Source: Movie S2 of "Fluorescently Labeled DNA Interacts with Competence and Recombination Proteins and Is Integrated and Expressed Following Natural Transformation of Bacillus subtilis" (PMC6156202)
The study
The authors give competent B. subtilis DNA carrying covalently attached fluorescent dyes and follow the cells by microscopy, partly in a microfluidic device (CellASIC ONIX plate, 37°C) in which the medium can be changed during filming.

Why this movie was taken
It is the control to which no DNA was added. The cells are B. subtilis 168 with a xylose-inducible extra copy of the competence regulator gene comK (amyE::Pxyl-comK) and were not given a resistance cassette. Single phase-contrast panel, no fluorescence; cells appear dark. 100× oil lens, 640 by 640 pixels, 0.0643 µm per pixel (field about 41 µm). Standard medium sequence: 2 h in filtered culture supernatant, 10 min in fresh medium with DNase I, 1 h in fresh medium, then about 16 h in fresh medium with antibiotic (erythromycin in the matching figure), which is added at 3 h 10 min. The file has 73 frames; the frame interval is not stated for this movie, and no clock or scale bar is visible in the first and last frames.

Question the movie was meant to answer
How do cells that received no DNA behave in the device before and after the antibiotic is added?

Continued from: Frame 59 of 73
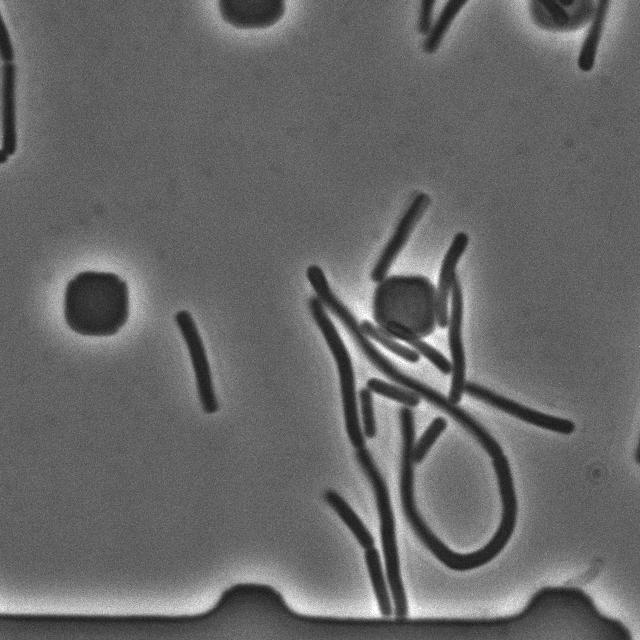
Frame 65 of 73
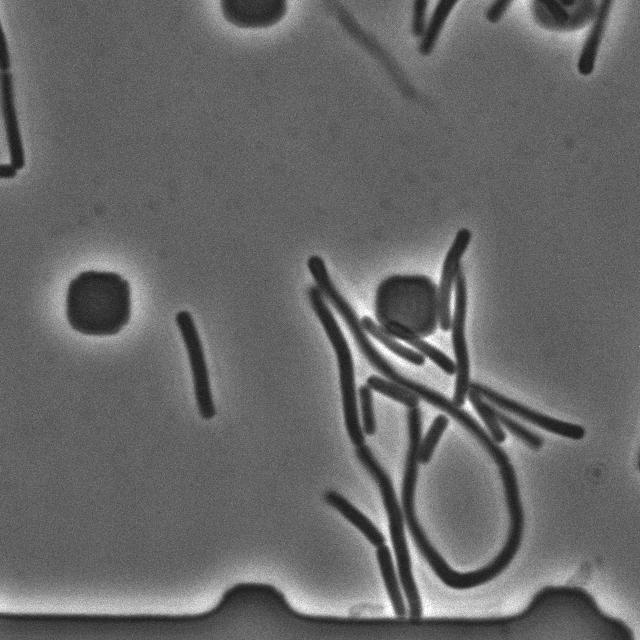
The cells that have been growing keep adding wall in the last hours of the run, again with no clear separation. The filament gains roughly 7–9% over six frames, to about 40 µm; its loop pushes toward the chamber wall while its lodged end creeps outward. Its doubling time is now about 12–14 h, well above the 8–9 h between frames 31 and 51, yet it still adds about 0.5 µm per frame, nearly what it added 40 frames ago. The longer doubling time therefore reflects a fixed addition to an ever longer cell more than a loss of synthesis. The notch on its flank persists without deepening, as expected if a septum there remains uncleaved. The left-hand chain gains about 4–6% and, braced against the wall, slides along it.

The sister freed earlier pivots at the pillar and is gone by frame 61 with no ghost, consistent with wash-out. Two short rods appear abruptly beside the filament by frame 65, so they are arrivals, not offspring. Faint curled material at the wall could be an empty envelope from elsewhere, but no tracked cell lyses. The three short rods remain intact and unlengthened.

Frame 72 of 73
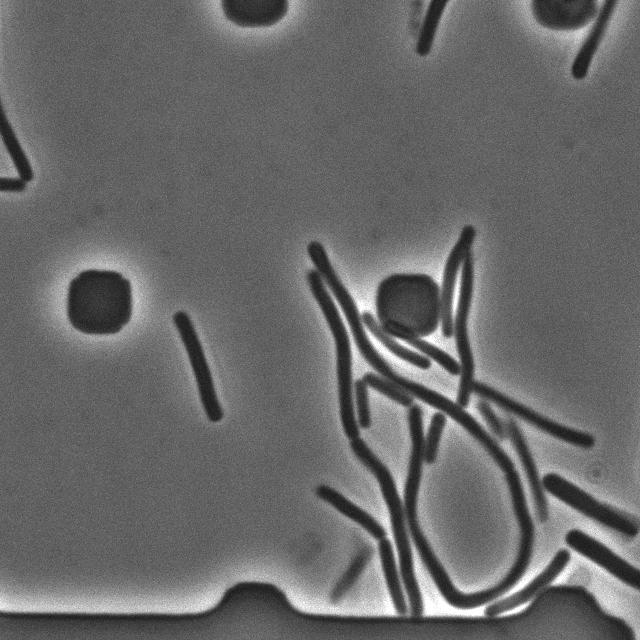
A third growth class has now entered: a joined pair of thick, dark rods, absent at frame 67 and already lodged outside the filament's loop by frame 68, so flow delivered it. Its upper cell then lengthens from roughly 3.5 to 5.7 µm in three frames and to at least 7 µm by frame 72, about 16% per frame, while its sister also elongates and swings alongside as their junction parts. That is a doubling time near an hour at 15 min per frame, whereas the filament gains only about 9% over the same seven-frame stretch since frame 65.

Because both classes share the liquid, nutrient exhaustion now looks a weaker explanation for the residents' slow growth. If erythromycin is present, the newcomers probably tolerate or resist it. With no DNA supplied, candidates include a spontaneous ribosomal mutant or carry-over of a resistant strain or contaminant. They are about 1.1 µm wide in phase contrast against 0.7–0.9 µm for the residents; since B. subtilis is reported to keep its diameter at all growth rates (PMC6126333), a different strain or contaminant deserves weight, though phase contrast cannot decide. More rods wash in at the end.

The three short rods remain intact and unlengthened.

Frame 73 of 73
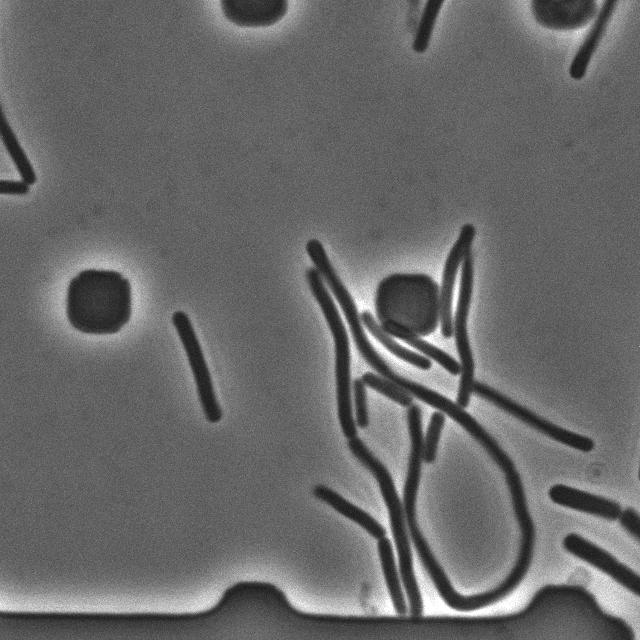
The fast-growing newcomer now completes a division, so its cell cycle is running while the residents' nearly stalls. Its upper cell, one unbroken rod of at least 7 µm a frame ago, is split by a clear gap into a daughter about 4.5–5 µm long and a second that extends out of view. The septum had probably already formed, and hydrolases then opened it quickly, unlike the residents' junctions, which stayed uncleaved for hours. This supports tolerance or resistance if erythromycin is present, but its origin is still unknown.

The filament, left-hand chain and three short rods do not measurably change. The rod at the bump and the blurred cells are gone without ghosts, consistent with wash-out.

Overall, no tracked resident resumes fast growth after the expected drug addition: growing cells elongate slowly without dividing freely, while the short rods stay arrested. That slow state began near frame 8, before the drug was due, so it cannot be read simply as partial ribosome inhibition. Nothing seen here links the newcomers to these lineages.

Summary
*B. subtilis* normally becomes transformable when ComK turns on its DNA-uptake genes. These cells can induce extra comK but received no DNA, so uptake could not give them resistance. Times assume 15 min per frame, the interval of companion movies in this study (18 h in all; antibiotic due between frames 13 and 14).

In presumed culture supernatant (frames 1–8, 0–2 h), the rods fall into two classes. Some grow about 9% or more per frame and divide, while three short rods beside them hardly lengthen. Just after frame 8, near the change to fresh medium, growth drops to about 2–4% per frame. No further step down is seen when the drug is due; some growers form daughters between frames 8 and 17. One static wall rod lyses in place at frames 18–20 (about 4.5 h).

From frames 28 to 73 (7–18 h), wall synthesis outpaces cell separation. One rod, about 6 µm long at the start, becomes a looped filament of about 45 µm, adding a nearly constant 0.55 µm per frame, and sister junctions persist for hours. The upper pair parts only at frames 55–56 (about 13.5 h). The three short rods stay intact and unlengthened. Most losses look like wash-out. Fast-growing cells arrive by frame 68 (about 17 h).

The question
Partly answered. Before the expected drug addition, cells without DNA grow and divide or stay arrested, and the growers have already slowed sharply (frames 1–13). Afterwards, tracked growers elongate slowly, rarely separate and never resume fast growth, while the short rods remain arrested (frames 26, 39, 55, 73). Most are restrained rather than killed: one wall rod lyses (frames 18–20), and a second had paled to a ghost-like outline by frame 8.

Because the slowdown precedes the drug, this movie does not by itself show what the antibiotic does to untransformed cells. The frame interval, the moment of drug arrival and the drug itself are not recorded here, competence is invisible, and flow removes cells, so survival cannot be counted. The fast-dividing newcomers (frames 68–73) are not traceable to the tracked residents.

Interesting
1. The growers slow at frames 8–9, about an hour before the drug is due, then one filament adds length at a fixed rate and separation lags for hours. Forced ComK expression is known to block division and lengthen cells (PMC12403567), so the control strain itself may cause this; a medium effect, or later ribosome inhibition sustaining it, is also possible. I am confident of the timing in frames, less of the hours, and unsure of the cause. Film with and without xylose and with and without drug, with a clock and an FtsZ or membrane marker.

2. Thick, flow-delivered rods grow about 16% per frame and divide beside slow residents (frames 68–73). At about 1.1 µm wide against 0.7–0.9 µm, they could be a contaminant or another strain, or resistant mutants. I am confident of the growth difference, not its cause. Recover outflow cells, measure drug tolerance and sequence them, and repeat with sterile inlets.

3. Three short rods stay unlengthened but phase-dark throughout, even when the filament pushes them. Natural competent cells are reported to hold growth for more than 90 minutes in fresh medium (PMC4474612), so about 16 h is very long for competence alone unless comK stays induced or the drug holds them; they may also be dormant or dead but intact. The arrest is clear; competence is a guess. Film a comG-promoter reporter with a membrane-potential dye, compare cells without xylose, then wash out the drug to test recovery.

